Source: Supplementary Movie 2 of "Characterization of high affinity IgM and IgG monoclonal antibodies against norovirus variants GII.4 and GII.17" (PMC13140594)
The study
The authors made mouse monoclonal IgM and IgG antibodies against virus-like particles (VLPs, capsids without infectious virus) of norovirus strains GII.4 and GII.17, and test how the number of antibody binding arms and the density of antigen affect binding.

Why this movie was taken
It is the tracking version of Supplementary Movie 1, made to follow one antibody molecule over time. It is a cell-free sample: GII.4 VLPs fixed on APTES-treated mica in PBS, imaged by high-speed atomic force microscopy (tapping mode, room temperature), with IgM antibody 14A10 added during imaging. There is no fluorescence; the orange colour scale shows surface height. The paper describes the VLPs as spherical, about 40 nm across, and IgM as about 30 nm. The red dot, where present, is an overlay marking the centroid that the tracking program assigned to the IgM. Single panel; 0.12 s per frame, printed clock 0.00 to 15.00 s; scale bar 20 nm.

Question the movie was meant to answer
Where is the IgM molecule relative to the VLP over time, and does its position change, and if so how?

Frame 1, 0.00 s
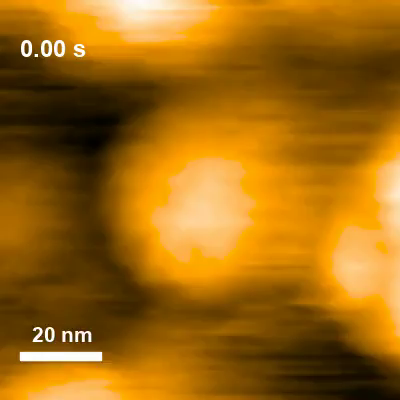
The central particle is most likely a GII.4 capsid held on the mica, with no IgM yet assigned to it. Norovirus VLPs self-assemble from the capsid protein VP1. In the T=3 capsid, known from other work to be about 41 nm across, 180 copies form 90 dimers whose protruding domains stud the surface, so the same epitope repeats every few nanometres; some GII.4 VLPs instead form a larger T=4 shell about 50 nm across (PMC8913647). Pentameric IgM carries ten Fab arms. Each arm may bind weakly and let go often, but while some arms hold, released ones can rebind nearby, so the whole molecule stays on: this is avidity. The experiment asks whether 14A10 stays at one site, shifts over the capsid or between capsids, or leaves.

The positively charged APTES surface probably holds the VLPs by electrostatic attraction, so movement of an antibody can be judged against them. Here the central particle rises as a rounded dome roughly 40 nm across, fitting one T=3 VLP, with its highest part near the middle. Other particles crowd around it. The one above it is slightly taller, and a lobe about 12 nm wide against the neighbour at the field edge stands about 2 nm lower than the dome top; it could be part of another VLP or bound antibody, and height alone cannot tell. No tracking dot is present, though an unrecognised antibody cannot be excluded.

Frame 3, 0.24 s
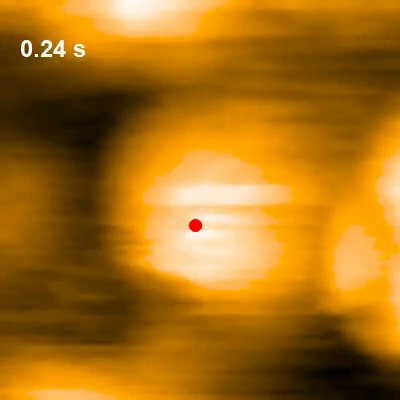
IgM 14A10 probably lands on the central capsid in this interval and goes from fleeting contact to a broader hold. At 0.12 s the extra height appears only as short streaks across the capsid's lower shoulder, with scan lines on either side still near bare-capsid height. Because AFM builds each image line by line, this suggests a molecule present, or still, for only milliseconds, perhaps held by one or two Fab arms.

By 0.24 s the height added to the bare dome has grown from about 190 nm² of streaks to about 1,000 nm². It stands about 6–7 nm high and lies mainly on the lower flank facing the neighbour, compatible with an IgM about 30 nm across, broadened by scanning, and bound by more arms. A sharp-edged band suggests it is still shifting or rocking during the scan, although tip pushing or brief feedback error could contribute. The tracked centroid moves about 5 nm toward the capsid centre; with such streaking, that is not yet evidence of a step between epitopes. Neighbouring particles stay put, so the capsid itself has not moved appreciably.

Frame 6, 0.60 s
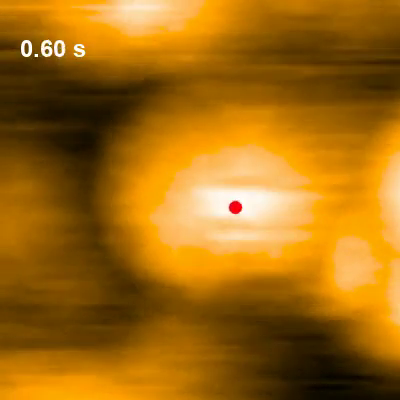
The IgM probably moves from the capsid's lower flank to its upper, neighbour-facing shoulder, passing through a near-loss. At 0.36 s extra height starts abruptly partway down the dome and covers the lower flank, as if the antibody settled or shifted there mid-scan. By 0.48 s that flank is back near bare-capsid height and only thin streaks remain, on the upper shoulder and reaching almost to the neighbour. By 0.60 s a broad cap about 7 nm high sits on that shoulder. The centroid has moved about 9 nm since 0.48 s, and the added height itself now lies about 20 nm from where it was at 0.36 s.

Some Fab arms may release and rebind other epitopes while others hold, a reach that an IgM about 30 nm across could make, though tip pushing, or unbinding followed by a new landing, could look similar. The 0.48 s position is the least certain, because the dot then lies on a dome little taller than bare capsid. This near-loss means the contact at 0.24 s was not yet a secure hold. Lasting contact with the neighbour is not shown.

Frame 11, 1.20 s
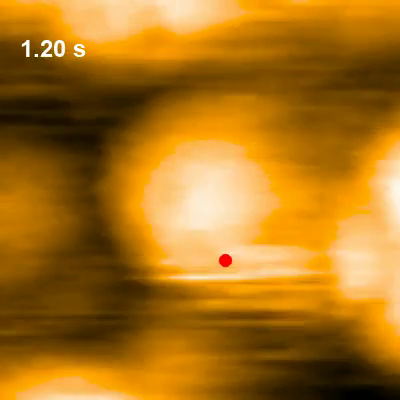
The IgM probably holds on the capsid's upper, neighbour-facing half for about half a second, then shifts abruptly down its flank. From 0.60 to 1.08 s its tracked centroid wanders only about 2–4 nm per frame, while the tall cap stays on that half but changes outline and streaking each time. That fits a molecule anchored by some Fab arms while others release and rebind, and it strengthens the case for avidity after the near-loss at 0.48 s.

By 1.20 s the centroid has jumped about 13 nm to the capsid's lower edge. The top is now a smooth, rounded dome, as expected for bare capsid, and streaky material lies along the flank toward the neighbour's lobe. The antibody there is probably loosely held and mobile, perhaps with free arms sampling the gap. The lobe only appears to grow because the height range has narrowed, so bridging has no support. Tip pushing, or release followed by recapture or a second IgM landing, could also explain the jump. A second IgM is plausible: the particle above loses about 4 nm of height within one frame at 1.08 s, while the central capsid still carries its cap, perhaps as another antibody leaves it.

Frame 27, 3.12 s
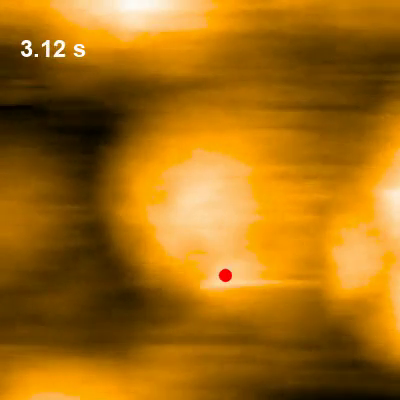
IgM 14A10 probably leaves the capsid just after the 1.20 s shift, and antibody-like material returns after more than a second. In every frame from 1.32 to 2.40 s the capsid is a smooth, untracked dome, so the 1.20 s position was a weak hold before release.

At 2.52 s a small streak appears on the neighbour-facing lower flank; the dot then sits on the nearly bare dome and may mark the capsid top instead. At 2.64 s a full-sized cap, about 6 nm high and with an area of about 800 nm², lands across the top and upper neighbour-facing shoulder. It is gone by 2.76 s, leaving thin streaks toward the gap. At 2.88 s streaks return along the lower flank, by 3.00 s a cap covers that flank, and at 3.12 s it is a compact wedge at the lower edge, about 4 nm from the 1.20 s centroid. A wide footprint therefore does not guarantee a long stay, whereas contacts on the lower flank now follow one another frame after frame.

The antibody may have stayed nearby and rebound. A different IgM could equally have landed, and the particle above regains about 3 nm of height at 2.88 s, as if antibody were binding there too. One molecule throughout is not shown, nor is bridging.

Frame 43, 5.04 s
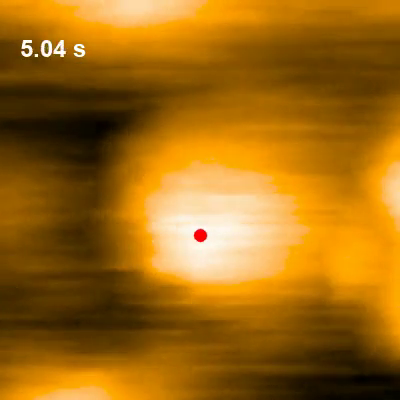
IgM 14A10 probably moves from a compact hold at the capsid's lower edge to a broader, multi-arm hold on its lower, neighbour-facing half. From 3.12 to 3.36 s the edge patch is small but already about 7 nm high, and it grows while its centroid moves under 3 nm. At 3.48 s the tracked centroid jumps about 12 nm up the dome as the patch roughly doubles, from about 500 to 1,000 nm². It then stays within a few nanometres, apart from a one-frame 5 nm excursion at 3.96 s, and is unchanged from 4.08 to 5.04 s.

This is the longest unbroken hold so far and the best support for avidity: once more arms engage, release of one no longer frees the molecule. The fixed dot overstates the stillness, because the height added to the bare capsid lies about 7–9 nm nearer the neighbour than the dot, and its centre still wanders by 1–4 nm between frames. Parts of the antibody probably flex or exchange epitopes. Cryo-EM of human IgM shows Fab pairs pivoting about a flexible hinge on a rigid core (PMC9588798), which would let arms move while the core stays put. A fresh landing at 3.48 s is possible.

The neighbour's lobe drops about 2 nm, but along the scan lines just beyond the tall cap, where feedback error is likely, so transfer from it is unproven.

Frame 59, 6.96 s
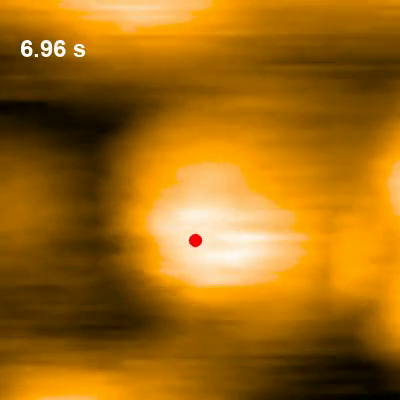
IgM 14A10 probably stays on the lower half of the same capsid but loosens briefly and re-settles. The tracked centroid is unchanged to 5.76 s while the tall cap recedes from the upper neighbour-facing shoulder. By 6.00 s that shoulder is near bare-capsid height and tall material starts abruptly partway down the dome, with the centroid about 4 nm away from its earlier place. One frame later, at 6.12 s, the broad cap is back and the centroid lies within 2 nm of where it began. This fits some Fab arms releasing and rebinding while others hold. Tip pushing, or release and recapture within about 0.1 s, is possible, but the area raised above the bare capsid never falls below about 550 nm² in any frame, so retention is the simpler reading.

From 6.36 to 6.72 s the added height is lower, about 4–5 nm. By 6.96 s it is back to about 7 nm and concentrated on the lower flank, with streaks toward the neighbour that may be mobile arms. The neighbour's lobe appears to rise and fade only because the height range changes, and no bridge forms.

The cap changes shape while the dot stays fixed, so parts of the antibody can move without shifting it.

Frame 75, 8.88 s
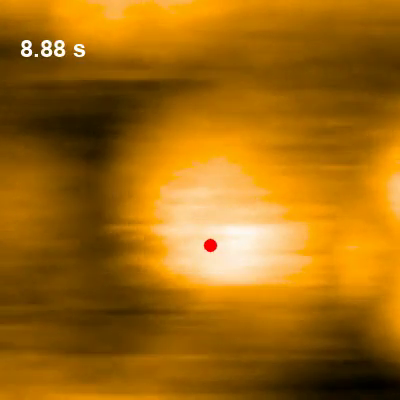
IgM 14A10 probably remains anchored on the lower, neighbour-facing flank of the same capsid, making one small early adjustment and then mainly reshaping in place. Its tracked centroid ends about 4 nm nearer the neighbour by 7.56 s and keeps that position in every frame to 8.88 s. That shift is small beside the changing cap outline, so a step between epitopes is not established.

The tallest point of the combined surface moves from low on the dome at 7.92 s toward the flank away from the neighbour at 8.28–8.52 s and back by 8.88 s. The bulk of the height added to the bare capsid does not follow: it stays on the neighbour-facing flank, centred within about 1–2 nm, with a thinner tail that varies on the opposite side. The tail and the thin streaks beyond it at 8.28 and 8.88 s may be arms briefly sampling that side, though tip pushing or feedback error could produce them. No frame returns to a bare dome, and the added area stays near 900–1,250 nm², which favours multi-arm retention, although unbinding shorter than a frame cannot be excluded. The neighbour's lobe shows no lasting bridge.

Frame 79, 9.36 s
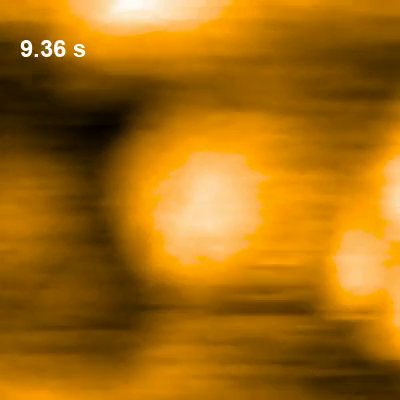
IgM 14A10 probably loses its grip over about 0.3 s, ending a tracked stay that began with the edge contacts at 2.88 s and lasted about 6.4 s. At 9.00 s most of the capsid top is back near bare-dome height, and tall material is confined to a band low on the dome, with the centroid about 4 nm lower. The area raised above the bare capsid then falls from about 870 nm² at 9.00 s to 580 at 9.12 s and 380 at 9.24 s, when only a thin, untracked band lies along the lower edge. By 9.36 s the capsid is a smooth dome.

This fits stepwise loss of Fab arms: with fewer attached, released arms no longer rebind before the last let go. As at 1.20 s, the weak hold lies at the lower edge, which could be a preferred exit route or the tip pushing the antibody. Scanning alone can break single-site streptavidin–biotin bonds and disturbs two-site binding less (PMC7496922), so an IgM down to its last arms may be the state most easily knocked off.

The neighbour's lobe only recovers the height it had while this capsid was bare at 1.56–2.16 s, so it shows no gain from a transferred antibody. The particle above does gain about 3 nm at 9.00 s, but before this capsid is bare, which fits a separate landing at least as well as transfer.

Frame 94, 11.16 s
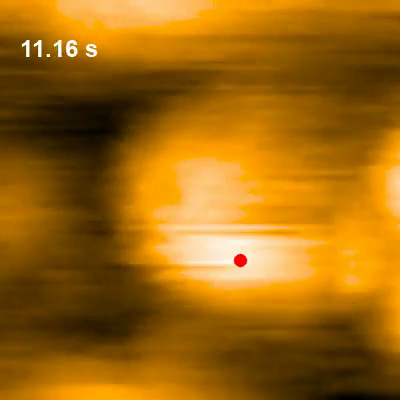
IgM 14A10 probably samples the capsid through several brief contacts before a broader hold begins on its lower, neighbour-facing flank. After the release the capsid stays a mostly smooth dome, and at 9.60 s thin streaks in the gap suggest something held too briefly to be imaged whole. At 9.84 s streaks assigned as IgM cross from the neighbour-facing side into the gap, and at 10.08–10.32 s low, streaky material on that lower flank is tracked for three frames. Each contact raises only about 100–230 nm² above the bare capsid. From 10.44 to 10.80 s the dome is again untracked, with faint streaks at most.

At 10.92 s extra height reappears in two places, on the neighbour-facing side and along the lower edge, as if the antibody moved during the scan. By 11.04 s it is one compact band on the lower flank, about 8 nm high, and by 11.16 s a cap starts abruptly partway down the dome there. This resembles the contacts from 2.52 s that led into the earlier hold: one or two Fab arms may touch and let go until enough engage together.

Repeated return to this flank suggests a nearby antibody source or better-exposed epitopes there. The lobe falls only about 1 nm as the cap appears, too little for the loss of an IgM-sized cap, so transfer is unsupported; a new IgM remains possible.

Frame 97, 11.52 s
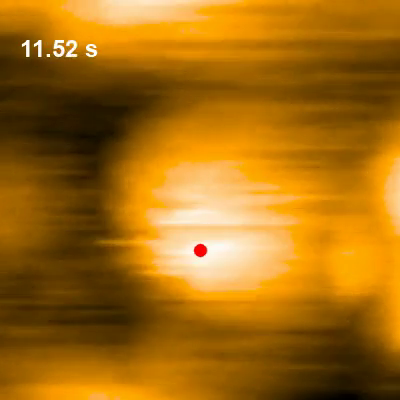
IgM 14A10 probably keeps its new grip on the capsid's lower flank while changing shape, then spreads back a little toward the capsid's middle. At 11.28 s the cap is a band low on the dome while the upper capsid looks bare, and the centroid has not moved. By 11.40 s the band has split into streaks and the tracked centroid has moved about 7 nm up and away from the neighbour. By 11.52 s a broader cap covers the lower half, and the centroid lies a further 4 nm from the neighbour.

The antibody does not come close to leaving: the area raised above the bare capsid stays at about 600–800 nm² throughout, and the centre of that added height moves only about 5 nm in total. This fits several Fab arms holding while others swing to fresh epitopes. Release and rebinding within a frame, or tip pushing, could look the same, and the fragmented 11.40 s image makes that position uncertain. The neighbour's lobe stays low, giving no sign of transfer.

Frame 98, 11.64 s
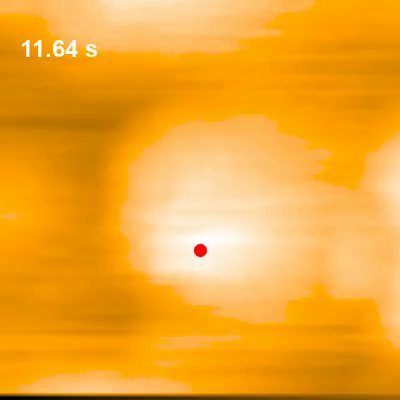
IgM 14A10 probably keeps its hold on the lower half of the capsid. The tallest material stays below the middle of the capsid, the tracked centroid does not move measurably, and the cap stands as high above the mica as in the frame before, about 14–15 nm including the capsid. The sharp break across the cap is gone, as is the thin streak beyond the flank facing away from the neighbour. The antibody may therefore have shifted less during this scan, with more Fab arms engaged or fewer swinging free. One calmer 0.12 s frame is weak support for that, because the stretched height scale could also mask streaks, and the dot has stayed fixed before while the cap changed shape.

The capsid has not grown: the mica background, the upper neighbour and the neighbour's lobe all rise together by roughly 13–14 nm, which is a height offset. The lobe stands no higher above the mica than before, so the apparent join between it and the capsid is not evidence of bridging.

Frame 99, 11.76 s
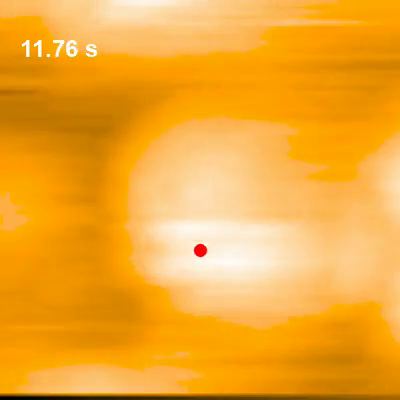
IgM 14A10 probably keeps its hold on the lower half of the capsid while part of it shifts or swings toward the neighbouring particle. The tracked centroid does not move measurably, yet the tall cap now reaches roughly 4 nm farther toward the neighbour-facing side, and the area raised above the bare capsid grows from about 900 to 1,200 nm², so the dot sits off-centre on it. The cap again starts abruptly just below mid-dome and is split into two bands, as if the antibody rocked or changed height during the scan. The calm at 11.64 s was therefore momentary and does not show that more Fab arms had locked on.

Some arms may hold while others release and sample nearby epitopes, although tip pushing or feedback error could also make the sharp edge. The upper capsid stays a smooth dome, so the change is confined to the antibody-covered half. The capsid still appears joined to the neighbour's lobe, but the mica background also remains raised, so bridging is still unproven.

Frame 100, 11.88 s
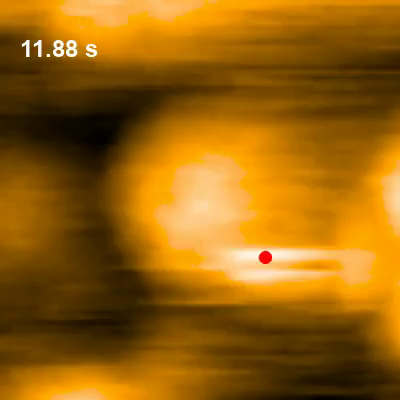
IgM 14A10 probably gives up its broad hold and shifts abruptly to the edge of the capsid's lower, neighbour-facing flank. Its tracked centroid jumps about 16 nm in one 0.12 s frame, almost entirely toward the neighbour, and the centre of the height added to the bare capsid moves about 10 nm, while the capsid itself moves only about 2 nm. The raised area shrinks from about 1,200 to 340 nm², so the broad cap has gone and was not merely displaced in its outline. The reach toward this side at 11.76 s may have been the start of the move, with leading Fab arms binding before trailing ones let go. Release and recapture, or tip pushing, could also produce it.

The antibody now appears as two bright bands reaching from the flank across the gap toward the neighbour's lobe, the same lobe seen from the start. The lobe gains no height where the bands point, and the bands run along the scan lines, so a mobile, loosely held antibody or feedback lag could stretch them. A transient reach toward the neighbour is possible, but bridging is not shown.

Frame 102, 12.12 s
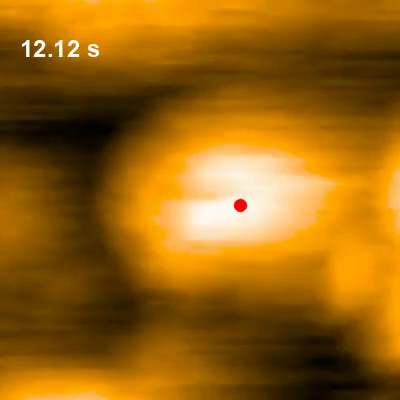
IgM 14A10 probably leaves the lower flank and re-engages broadly on the capsid's top and upper, neighbour-facing shoulder. By 12.00 s its tracked centroid moves about 9 nm away from the neighbour along the lower edge, where a compact raised band sits, while streaks already cross the upper neighbour-facing shoulder. The antibody was therefore probably loosely held and visited both places within that one scan, unless two antibodies were present, so the centroid is uncertain. By 12.12 s the centroid has jumped about 16 nm up the dome, under a cap about 35 nm wide, and the lower edge is clear. The height added to the bare capsid has moved about 20 nm, to the same shoulder occupied at 0.60–1.08 and 2.64 s.

A few remaining Fab arms may have held while others rebound higher up, since the move is shorter than an IgM is wide, although release and recapture, a second IgM, or tip pushing could look the same. The break across the cap suggests that it is still shifting.

The bands across the gap are gone and the neighbour's lobe is unchanged, so nothing suggests that the antibody crossed to it.

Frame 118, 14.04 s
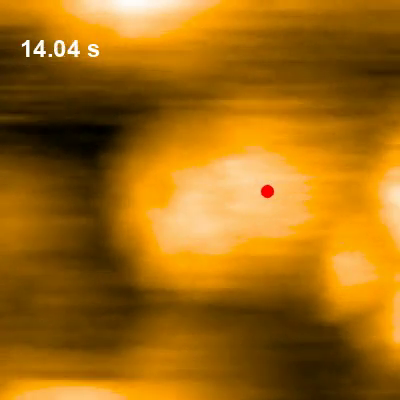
IgM 14A10 probably settles about 5 nm farther out on the capsid's upper, neighbour-facing shoulder and then stays there. Its tracked centroid moves about 6 nm by 12.48 s and afterwards mostly wanders 1–3 nm per frame, with one 5 nm excursion at 13.56 s. The tall cap shrinks to a short streaky band at 12.72 s, and from 13.08 s the surface is a low, irregular plateau no higher than the top of a bare capsid.

That plateau still carries an antibody-sized load. Compared with the bare capsid it has a compact extra patch, roughly 25–30 nm across, on the sloping shoulder, where a bare dome would fall away, while the rest of the dome is little changed. This makes wholesale capsid deformation less likely and favours continued binding. The patch thins from about 6–7 nm high to about 4–5 nm by 13.44–13.68 s, when the shoulder breaks into streaks, then recovers to about 5 nm and its fuller area by 14.04 s. Some Fab arms may have released and rebound, or the antibody may have flattened for a time.

The neighbour's lobe persists without bands crossing the gap, so bridging has no support.

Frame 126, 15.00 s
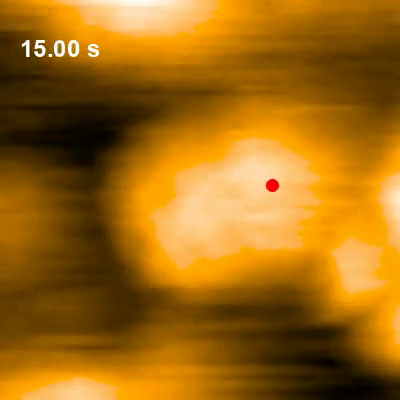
IgM 14A10 probably stays on the capsid's upper, neighbour-facing shoulder to the end of the movie, almost still. Its tracked centroid shifts no more than about 1–4 nm between frames and ends within about 2 nm of its 14.04 s position. The patch of height added to the bare capsid is steadier still: its centre moves by under about 1.5 nm per frame, and it keeps an area of about 600–700 nm² and a height of about 5–6 nm. The plateau's highest point alternates between the capsid's own centre and this shoulder because the two are now nearly level. An antibody-sized patch in one place for about 1 s, without the reshaping of earlier holds, strengthens the case for binding by several Fab arms, although arms are not resolved.

The plateau's edge reaches toward the neighbour at 14.64 s and then draws back, perhaps as mobile arms sample the gap. The neighbour's lobe rises by about 1 nm then, but a gap remains, so bridging is still unproven.

Over the whole movie, antibody-like material alternates between local holds, abrupt shifts of about 12–16 nm and losses with later returns. Because of those losses, one IgM cannot be assumed throughout.

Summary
GII.4 capsids repeat the same epitope across a surface-held particle, and pentameric IgM 14A10 has ten Fab arms. Individual arms can probably release and rebind while others hold, so the antibody can shift without leaving. The capsid starts as a bare, untracked dome (0.00 s). IgM-like material lands on the lower flank by 0.24 s, nearly disappears at 0.48 s, holds on the upper neighbour-facing shoulder until 1.08 s, then shifts about 13 nm to the lower edge at 1.20 s. The dome is bare from 1.32 to 2.40 s. A full-sized cap returns for one frame at 2.64 s, and from 2.88 s contacts on the lower flank run unbroken into a tracked stay of about 6.4 s (broad from 3.48 s), during which the cap reshapes more than it moves. It shrinks to the lower edge and is lost by 9.36 s. After brief contacts, a new hold begins at 10.92 s. Jumps of about 16 nm at 11.88 and 12.12 s carry the antibody to the edge of the lower flank and then to the upper neighbour-facing shoulder, where an antibody-sized patch stays until 15.00 s.

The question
The movie answers this largely. Tracked IgM lies on or at the edge of one VLP, mainly at two places on its neighbour-facing side, the lower flank and the upper shoulder. Its position changes in three ways: small local shifts (4.08–8.88 and 12.48–15.00 s), abrupt jumps of about 12–16 nm within one 0.12 s frame (1.20, 3.48, 11.88, 12.12 s), and undetected intervals (1.32–2.40, 9.36–9.72, 10.44–10.80 s). The tracked positions at 3.12 and 15.00 s are about 25 nm apart, so relocation on the capsid is well supported. The dot is only an approximate position: the height added to the bare capsid is centred on average about 6–7 nm nearer the neighbour. Arm-by-arm walking is inferred, because Fabs are not resolved and rebinding or tip pushing could look similar. One continuous molecule is not established. Bridging or transfer to the neighbour is not supported: its lobe is present from the start and never gains the 5–8 nm that bound antibody adds here.

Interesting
1. Sustained holds follow brief contacts (2.52–2.88 s, 9.84–10.80 s), and the long stay shrinks to an edge contact before loss (raised area about 870, 580, 380 and then near 0 nm² over 9.00–9.36 s). Binding may therefore pass through a few-arm state. Moderate confidence in the pattern, low in the mechanism, since HS-AFM scanning can itself break single-site binding (PMC7496922); compare dwell times of IgM, IgG and Fab at varied epitope density and tip force.

2. The antibody returns to the same two places: the upper shoulder (0.60–1.08, 2.64, 12.12–15.00 s) and the lower flank (0.24–0.36, 2.88–9.12, 10.92–12.00 s), and crosses about 15–20 nm between them in one or two frames. Epitopes may be better exposed there, or the crowded neighbour or scan direction may favour that side. Moderate confidence in the positions, low in the cause, from one capsid; compare isolated and paired capsids, and rotate the scan direction.

3. The particle above gains and loses about 3–4 nm within single frames (lost at 1.08 s, regained by 2.88 s, gained at 9.00 s and lost at 9.72 s), sometimes while the central capsid still carries IgM. Other antibodies may be exchanging on neighbouring capsids, so a return need not be the same molecule. Low confidence, because that particle is cut by the field edge; image a wider field at low antibody concentration.

